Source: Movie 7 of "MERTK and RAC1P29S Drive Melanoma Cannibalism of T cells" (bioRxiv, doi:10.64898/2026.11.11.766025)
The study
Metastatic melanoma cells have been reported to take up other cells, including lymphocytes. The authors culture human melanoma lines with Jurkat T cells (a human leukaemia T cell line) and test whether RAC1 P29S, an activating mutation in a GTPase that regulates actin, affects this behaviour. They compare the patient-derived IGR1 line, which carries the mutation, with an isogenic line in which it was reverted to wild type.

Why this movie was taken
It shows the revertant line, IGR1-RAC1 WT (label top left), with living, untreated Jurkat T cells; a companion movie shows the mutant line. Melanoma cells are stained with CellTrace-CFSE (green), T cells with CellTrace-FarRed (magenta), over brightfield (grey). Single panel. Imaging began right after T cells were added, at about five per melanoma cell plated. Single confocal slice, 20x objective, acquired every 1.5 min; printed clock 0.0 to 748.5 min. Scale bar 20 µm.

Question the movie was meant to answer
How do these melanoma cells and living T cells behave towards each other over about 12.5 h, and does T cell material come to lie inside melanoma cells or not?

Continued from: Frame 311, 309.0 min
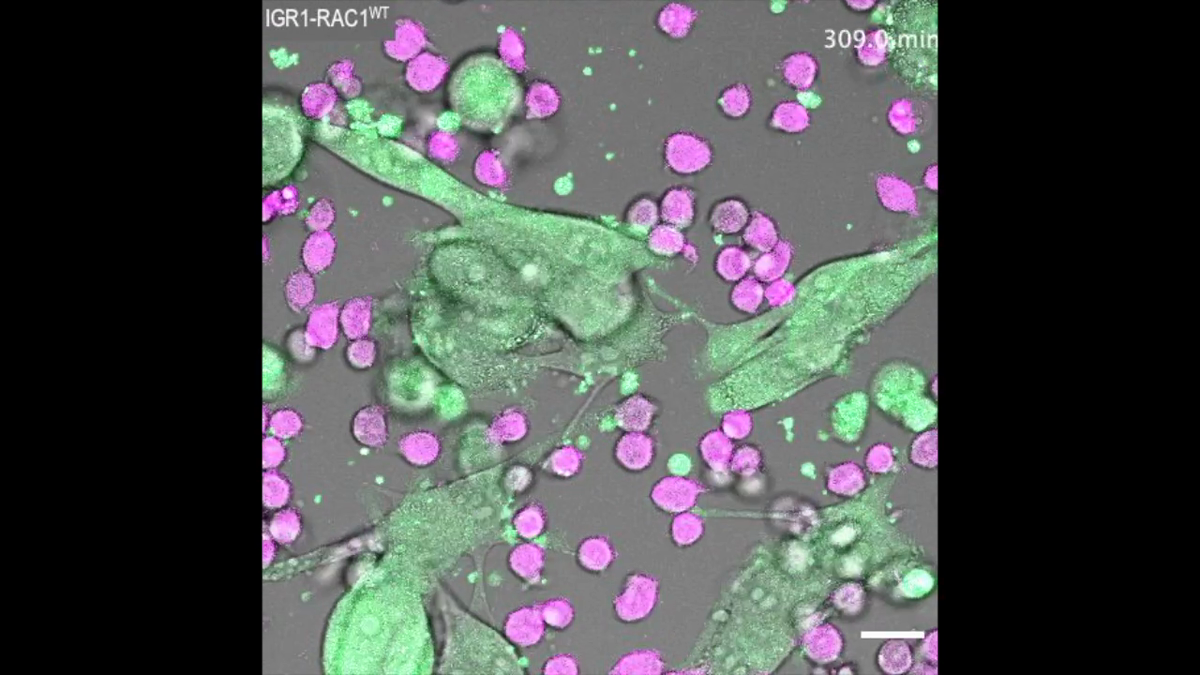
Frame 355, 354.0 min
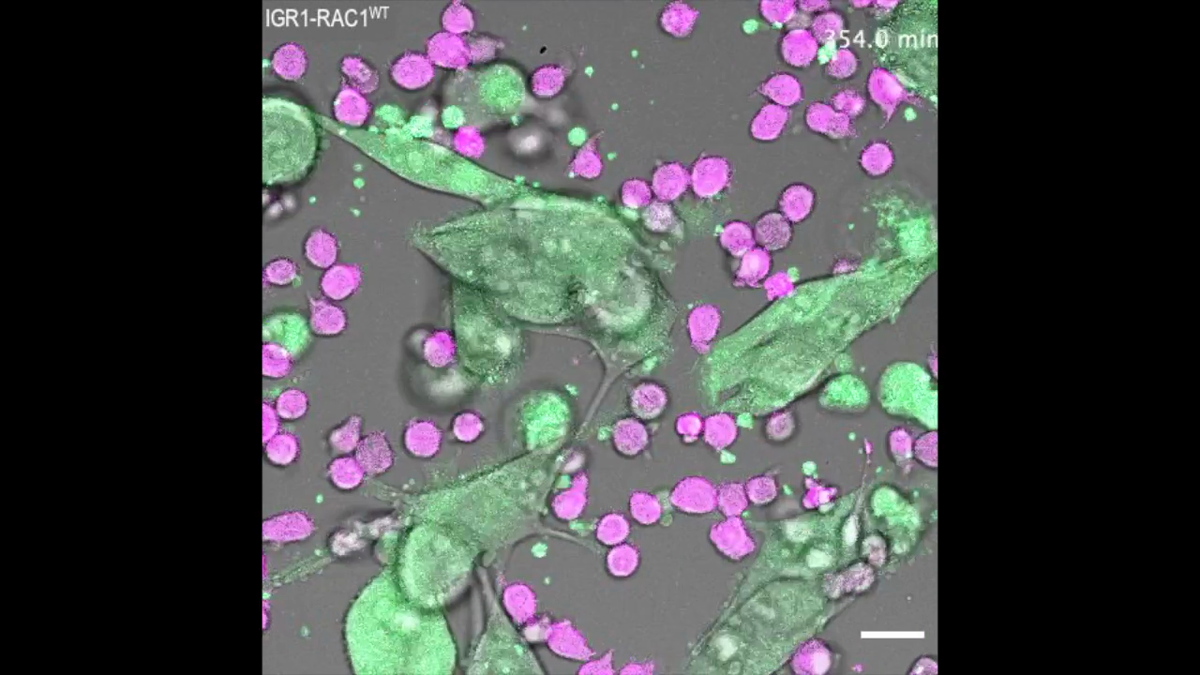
The central melanoma cluster loses its spread lower margin again, so the respreading seen at 309 min did not produce stable adhesion. A gap beneath it is obvious by 324 min, and by 348 min the remaining membrane forms a concave edge between a rounded lobe and a thin stalk. This fits cortical tension pulling membrane between the surviving anchorage points. The thin link to the right-hand cell is lost by about 333 min. Below, a dome appears where the lower-left spindle cell meets its bright neighbour by 331.5 min, probably a melanoma cell contracting and piling up.

The upper melanoma cell behaves differently: it holds its sphere for about 50 minutes, then at 354 min changes abruptly into a bright lobe beside a dim one, which fits anaphase and cleavage in a mitotic cell.

T cells stay at the spindle cell's right edge, and a pale body with variable FarRed persists at its tip, but no closing cup is visible. Beside the lower-right cell, FarRed-bearing material is fragmented by 348-354 min, consistent with a T cell dying outside it. Pale bodies there remain ambiguous, some with weak FarRed at the margin. Loose CFSE-labelled cells still drift and lose focus.

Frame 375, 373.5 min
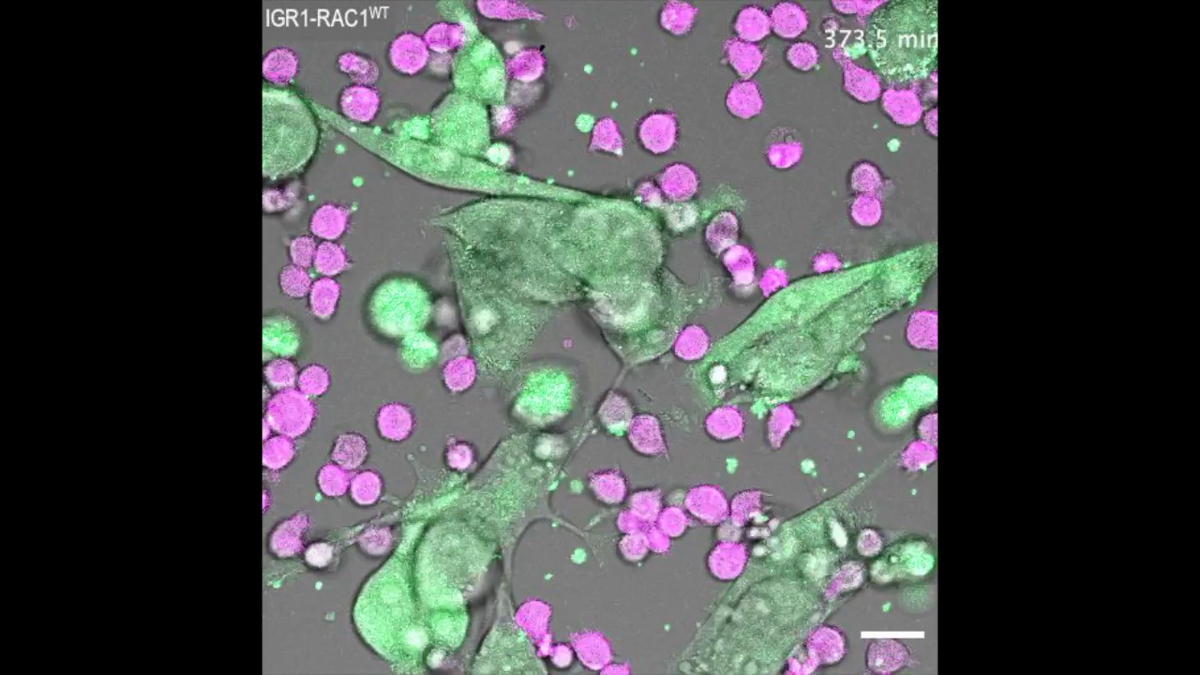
The upper melanoma cell has divided. Its two lobes are separate rounded cells by about 356 min, one dimmer because it lies partly out of the slice. From about 366 min both respread, the bright one drawing out into a spindle and the other settling beside the upper-left process, which is normal daughter reattachment.

A T cell in the open space, touching no melanoma cell, is probably dying: around 360-363 min its FarRed becomes uneven, and by 367.5 min it is confined to half the cell beside a clear blister. Dying T cells therefore need not be products of melanoma attack. Two compact, knobbly FarRed-bright bodies, probably dying T cells, stay attached outside the right-hand melanoma cell's upper edge; one has been there for over four hours without uptake.

At that cell's lower tip, a shrunken, blebbed FarRed-bright body about 7 µm across arrives by 355.5 min and by about 360 min lies within the cell outline, very refractile, while thin ruffles extend past it. Its FarRed fades in this bright spot, where weak label could be masked, but shows again briefly near 367.5 min. It may be lying above the slice or newly enclosed; no cup or vacuole settles this. The FarRed fragments near the lower-right cell also become refractile and pale. The central cluster's left point retracts and its lower lobe respreads.

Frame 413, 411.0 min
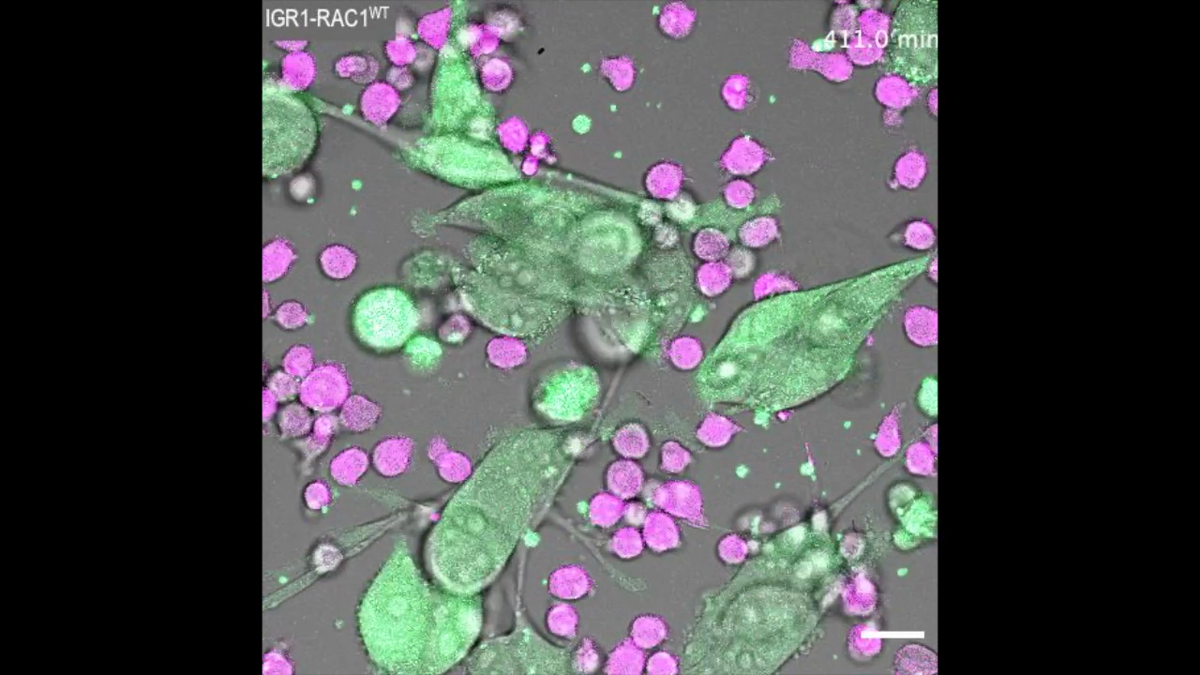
The lower-left spindle cell is contracting into a compact capsule, probably because cortical actomyosin tension is overcoming its substrate adhesions. It loses its ragged left margin between about 391 and 405 min, leaving thin strands behind. Its lower end takes the place of the dome and contains several round bodies grouped like nucleoli in one nucleus, so the dome was probably this cell's own piled-up body. The central cluster's lower-left lobe also pulls in its triangular margin, and similar round bodies become clearer inside it. None shows evident FarRed, and the T cell beneath that lobe remains outside throughout.

The refractile body in the right-hand melanoma cell's lower tip stays within the outline while the cell broadens and smooths, now with a dark ring and CFSE-bearing cytoplasm around it. Firm attachment or enclosure therefore looks more likely than loose overlap, but without clear FarRed one slice cannot say whether it is inside. FarRed-bearing fragments appear beside the upper-left melanoma cells by about 380 min, probably from a T cell dying outside them. Above, the two daughters of the divided cell keep spreading and elongating.

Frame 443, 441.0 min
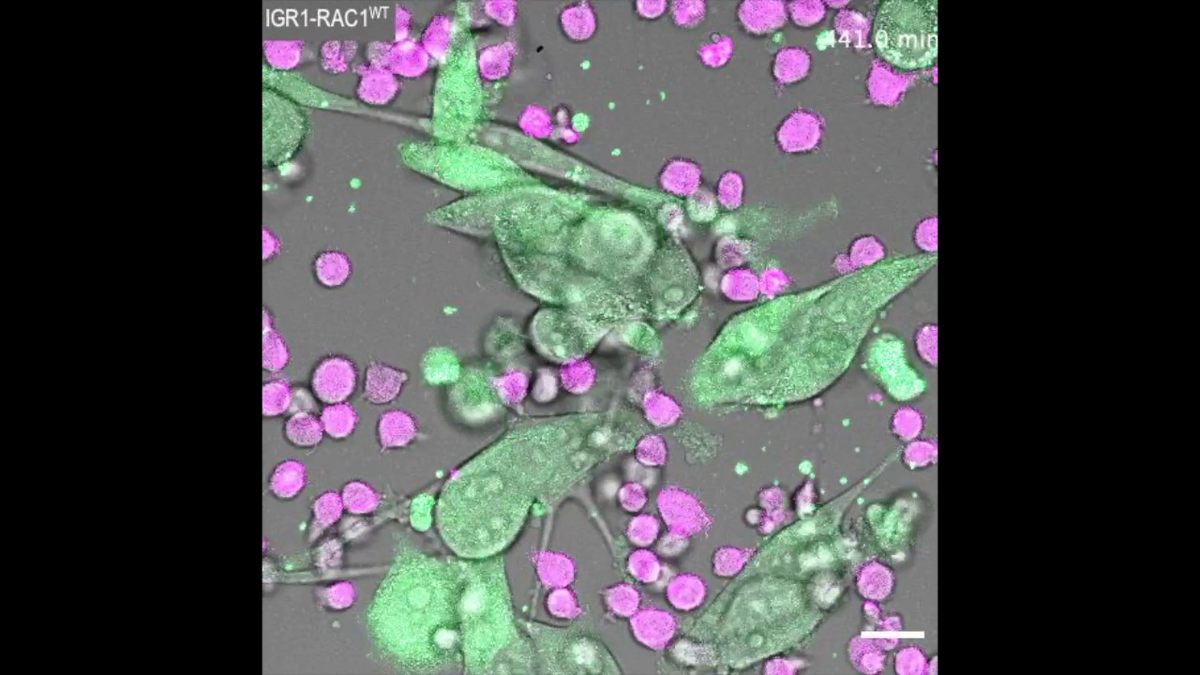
Cortical contraction and adhesion loss now dominate in the central melanoma cluster, and the T cells beside it are still not drawn in. Its lower-left lobe holds until about 435 min, then collapses into a round lobe by 441 min. That speed suggests tension abruptly released the remaining anchors. Meanwhile the slender process above the cluster thickens along its length, probably as cell body moves into it, so protrusion continues.

The capsule-shaped cell bends and its upper end spreads. A FarRed speck stays pinned at its left margin throughout, attached but not visibly internalised. The dying T cell fragments near the upper-left melanoma cell now lie free of it, so these apoptotic-looking pieces were not taken up.

Refractile bodies without clear FarRed appear over the bright lower-left melanoma cells by about 432-441 min; they could be overlying or enclosed. The ringed body in the right-hand cell persists, its depth still unproven.

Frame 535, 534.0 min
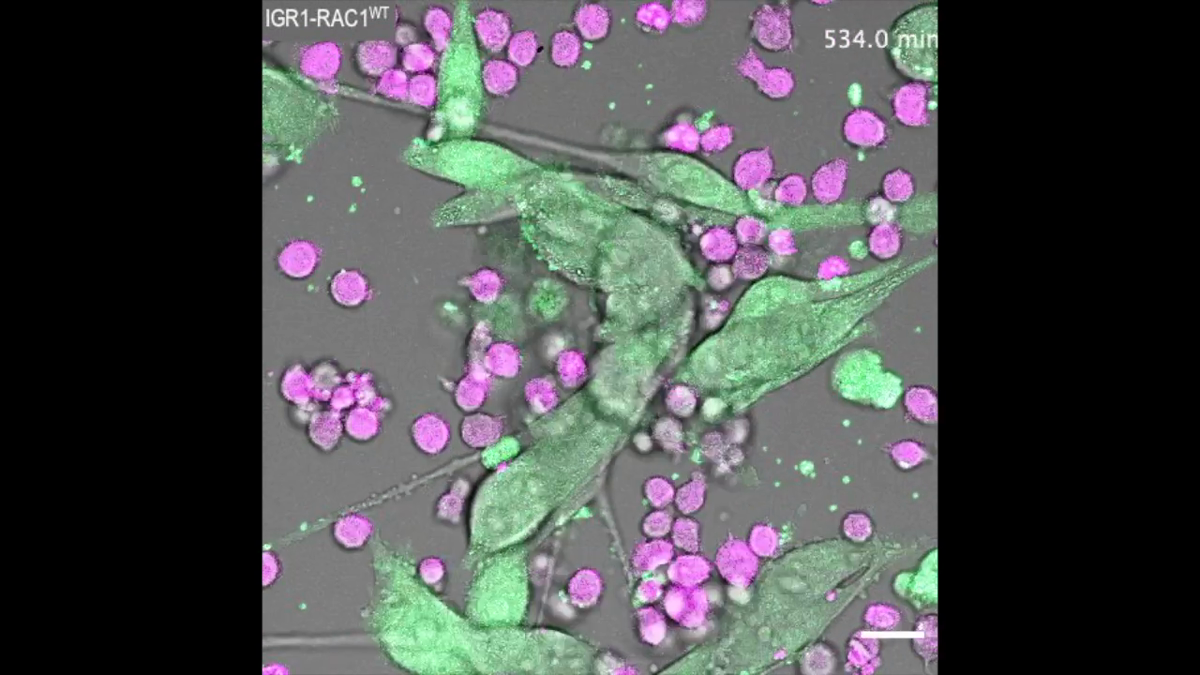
The melanoma cells are respreading and reconnecting, which probably means protrusion and new adhesion are again outpacing contraction. The central cluster's lower lobe spreads briefly, rounds again by 471 min, then lengthens after 504 min until it overlaps the capsule-shaped cell by 534 min. Above it, a cell body moves along the slender process, confirming my earlier guess, while a broad process lengthens ahead of it.

T cells still stay outside. The ringed body in the right-hand cell shifts to that cell's upper margin by about 460-473 min, and by about 511 min a small body with weak FarRed, possibly the same one, lies just outside in the neighbouring pocket. That favours a dying T cell riding on the surface over enclosure. The refractile bodies over the bright lower-left cells are gone by 487.5 min, and most over the lower-right cell disappear as it flattens, so most were probably overlying. A shrunken FarRed-bright T cell clings beneath the cluster's lower lobe for about 40 minutes without being taken in. A FarRed speck about 3 µm wide lies within the lower-right cell's outline from about 471 min, with another by 534 min; these could be stuck or engulfed fragments, not whole T cells.

Away from melanoma, a T cell clump intact at 520.5 min contains blebbed fragments by 534 min, suggesting rapid apoptosis without melanoma contact.

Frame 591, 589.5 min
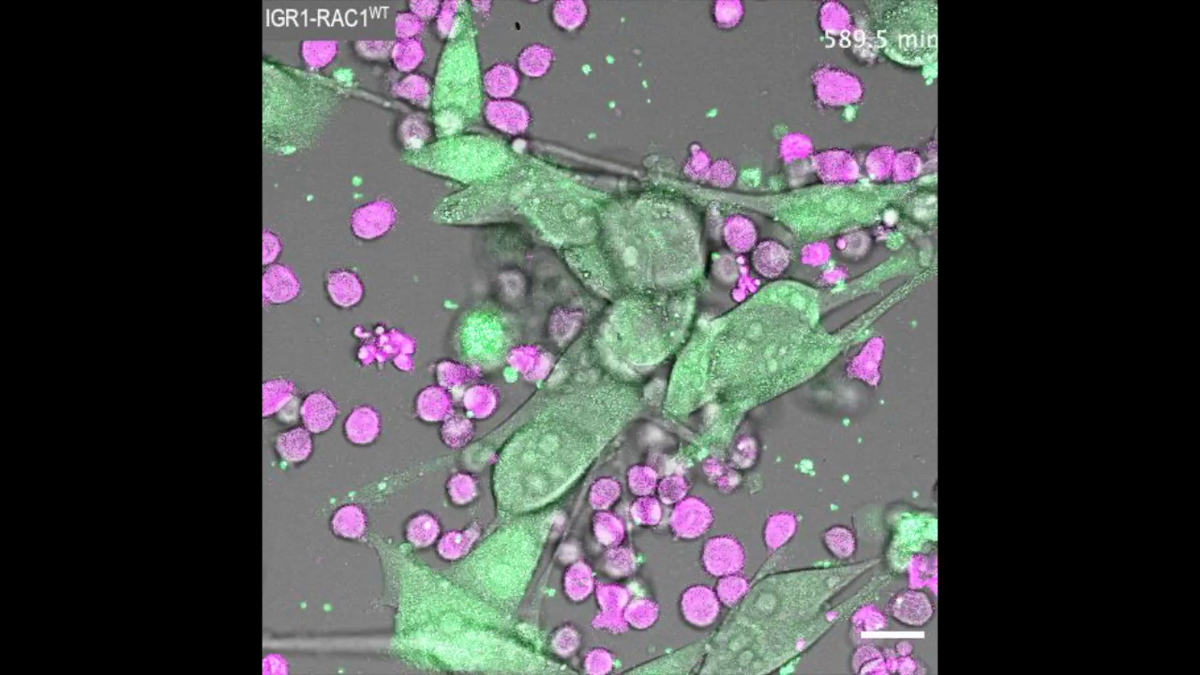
The central melanoma cluster contracts again while a neighbour migrates, and T cells still die beside these cells without visible capture. Its two upper cells become stacked, rounded domes by about 552 min and stay that way, probably because cortical tension outpaces adhesion. Meanwhile the cell body on the slender process above glides about 45 µm along it in under an hour, showing that this line moves readily with wild-type RAC1.

The blebbed T cell in the open-space clump has separated as a fragment cluster by 552 min. In the pocket between the central cluster and the right-hand melanoma cell, a knobbly body brightens with FarRed around 544-549 min, and a T cell beside it breaks into a string of pieces between about 556 and 566 min. The FarRed-bright pieces stay outside, so proximity to melanoma is not enough for uptake even of apoptotic-looking material.

The nucleoli-like bodies in the capsule-shaped cell sharpen inside an oval outline, and its FarRed speck remains at the margin. The specks in the lower-right cell come to lie at its edge as it narrows, one beside the notch at its process, so they may have been stuck to the surface. A CFSE-labelled rounded body beside the capsule pales by 562.5 min, leaving a faint outline: it may have leaked dye or left the slice.

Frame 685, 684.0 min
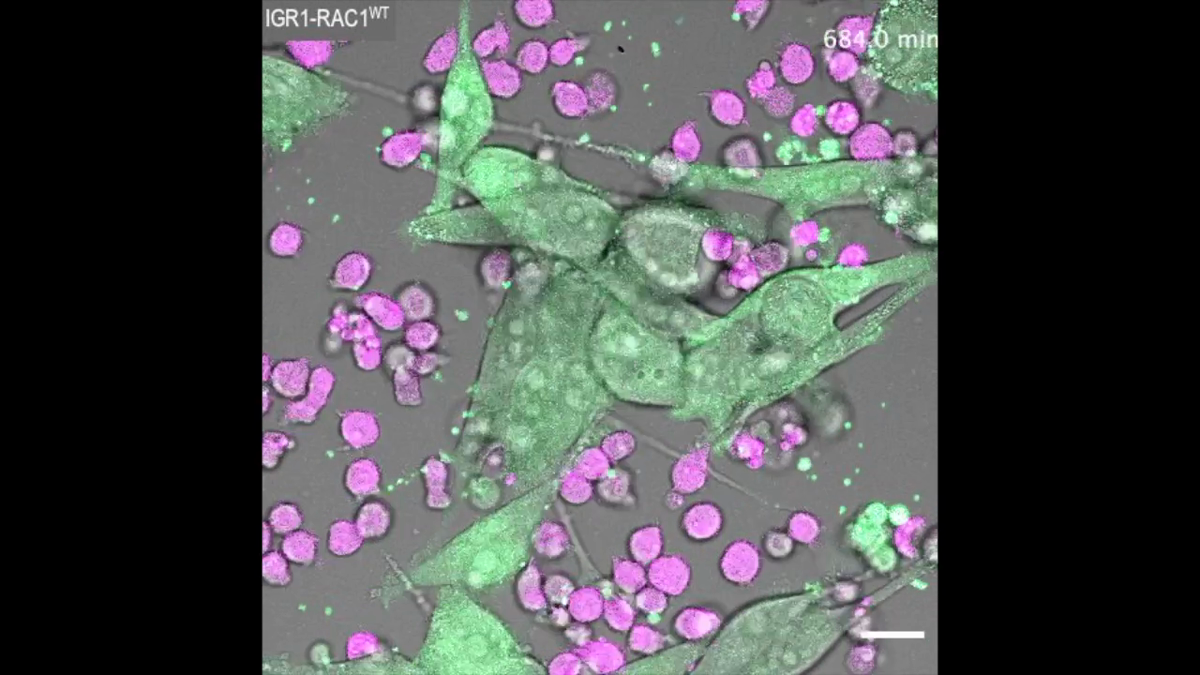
The central melanoma cells are respreading into a connected sheet, with T cells still at its edges. The capsule-shaped cell keeps its outline until about 636 min, then flattens and broadens by 667.5-684 min, probably as protrusion and adhesion relieve cortical tension. Its nuclei, each with several nucleoli, become easy to see as it thins. The lower dome beside it also flattens and abuts the right-hand cell, which has meanwhile ruffled and reclosed its contact with the cluster. Below, the two bright melanoma cells do the opposite: one contracts around 606-636 min and they pull apart. Within the right-hand group a round, CFSE-bearing outline more than 20 µm across sharpens by about 657-684 min, too large for one T cell.

The FarRed speck stays at the capsule cell's lower-left margin throughout. The speck that had lain within the lower-right cell is outside its flank from about 610 min, which argues that it was stuck to the surface rather than engulfed. A T cell-sized body with weak FarRed overlaps the capsule cell's margin at 684 min, its depth unresolved. A FarRed-bright T cell presses against the upper dome's edge from about 652.5 min, but no cup closes. Fragmented T cells, in the pocket and the open space, persist uncleared.

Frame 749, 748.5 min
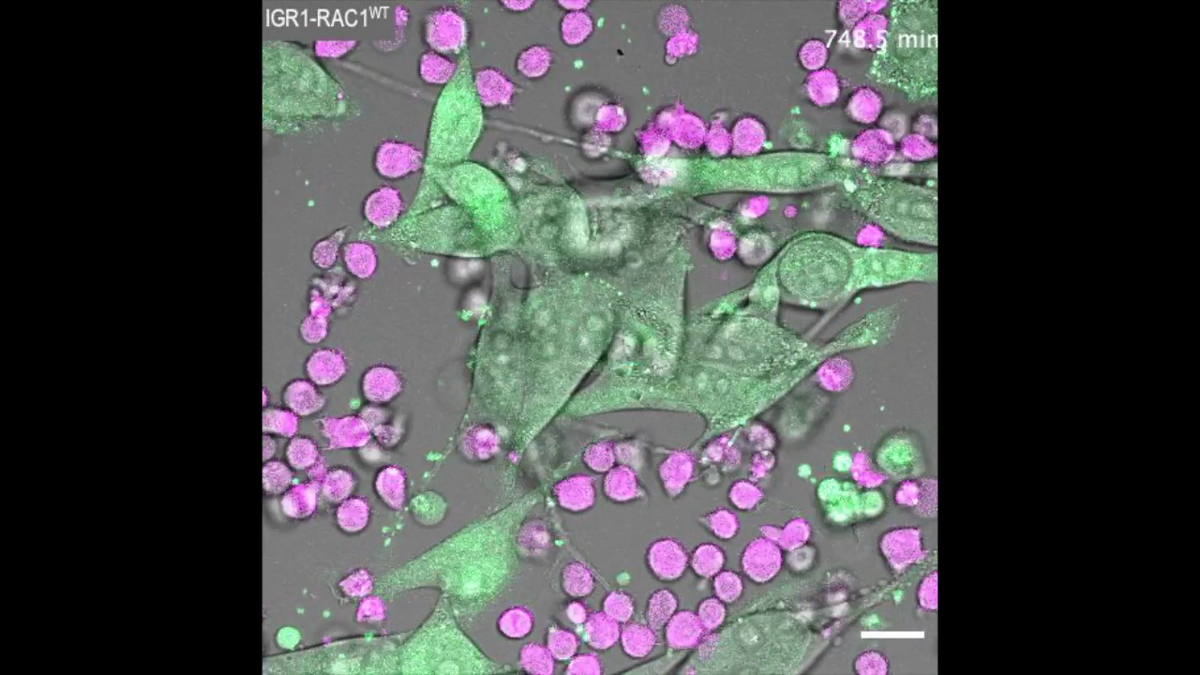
The melanoma cells end the movie still spreading and pulling apart, with T cells at their surfaces and none convincingly inside. The two central domes flatten by about 715-727 min, the upper one putting out a straight-edged sheet, probably as adhesion and protrusion overtake cortical tension. What I called the right-hand cell splits along a widening gap from about 727 min, so it holds at least two cells. The upper one contains the round, CFSE-bearing body, about 23 µm across and without FarRed. Bright bodies that look like this cell's own nucleoli lie beside it, so it may be an overlapping or enclosed melanoma cell rather than the nucleus, but no DNA or membrane marker decides this.

T cells line the upper-right spindle cell for about 50 minutes as intact neighbours, and a compact FarRed-bright body still clings outside the split-off upper cell. The faint body at the former capsule cell's margin turns FarRed-bright, favouring a T cell on the surface. The pocket's fragments are FarRed-bright until about 717 min, then fade; by about 725 min two small refractile bodies lie within the outline of the melanoma process beside them. They could be fragments sliding over the process or just taken up. Over 12.5 h, wild-type RAC1 cells thus protrude, divide and bind T cells without visible whole-T-cell engulfment, although this single slice leaves small fragments unresolved.

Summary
Adhesion and actin-driven protrusion compete with cortical tension in these melanoma cells, while T cells repeatedly touch their surfaces and leave. From 0 to 132 min, T cells lined melanoma edges, changed shape and moved on, and also clustered reversibly with one another. The melanoma cells also proliferated: one rounded cell pinched in two at about 67.5 min (probably a division), a second rounded by 78 min, furrowed at 132 min and gave two separate daughters by about 134 min, and a third was spherical by about 303 min and split at 354 min into daughters that respread from about 366 min. The central cluster contracted by 273 min, respread by 309 min, collapsed again by 441 min, domed at about 552 min and flattened by 748.5 min. One T cell stayed docked at this cluster for well over an hour, and what was probably the same cell lay free at 265.5 min. T cells fragmented both beside melanoma cells and away from them. Many pale bodies over melanoma cells were probably T cells above the slice; one slid to the cell's edge and regained FarRed between about 172 and 190 min. The clusters of round bodies in spindle cells are probably nucleoli. With RAC1 reverted to wild type, these cells still spread, contracted, migrated and divided.

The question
Largely answered for whole T cells in this field. Living T cells contact melanoma repeatedly, sometimes for more than an hour, but I saw no membrane cup close around one and no convincing FarRed-filled vacuole. T cells remain at melanoma margins at 0, 132, 309, 441 and 748.5 min. In the authors' mutant close-up, swallowed T cells stay FarRed-bright inside CFSE-filled cytoplasm for about two hours, so a similar event should have been recognisable here. FarRed bodies ringed by CFSE averaged under one per frame in this movie, without a steady build-up, and rose from about 2.4 in the first third to 7.6 in the last third of the mutant companion. Melanoma cells cover more of that field, so chance overlap is also higher there, and one field each is not a statistical comparison. The main candidates here weaken on tracking: a shrunken T cell within the right-hand cell's outline from 360 min reached its margin by about 473 min and may have left it by 511 min, and the main FarRed speck in the lower-right cell (from about 471 min) lay outside it from about 610 min. Uptake of small fragments cannot be excluded: one slice cannot place them in depth, and refractile bodies near the pocket's fragments at about 725 min are unresolved.

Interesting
1. Dying T cells beside melanoma stayed outside for hours. Compact FarRed-bright bodies clung to the edge of the right-hand group from at least 114 min to the end, and a T cell that broke up at about 556-566 min kept FarRed-bright pieces in its pocket until about 717 min. Wild-type RAC1 cells may bind apoptotic material but clear it poorly. Moderately sure they are dying T cells, less sure that the same body persisted or that clearance fails. Test with annexin V, a pH-sensitive T cell dye and z-stacks, adding pre-killed T cells.

2. Melanoma rounding had at least two causes. Some spheres ended in division (132 and 354 min, probably 67.5 min), while other domes rose and respread without visible cleavage, and one cell body glided about 45 µm along a slender process in under an hour (before 589.5 min). The changes are clear; alternating actomyosin tension and adhesion in the non-dividing cells is my inference. Test with DNA, myosin and adhesion reporters, ROCK inhibition and melanoma cultured alone, to see whether T cells matter.

3. A melanoma cell contains a round, CFSE-bearing body about 23 µm across at 748.5 min, its outline sharpening from about 657 min, beside what look like the host cell's own nucleoli. Melanoma-in-melanoma enclosure, simple overlap and a nucleus all remain possible. Test with DNA and membrane markers in z-stacks, using two differently labelled melanoma populations.

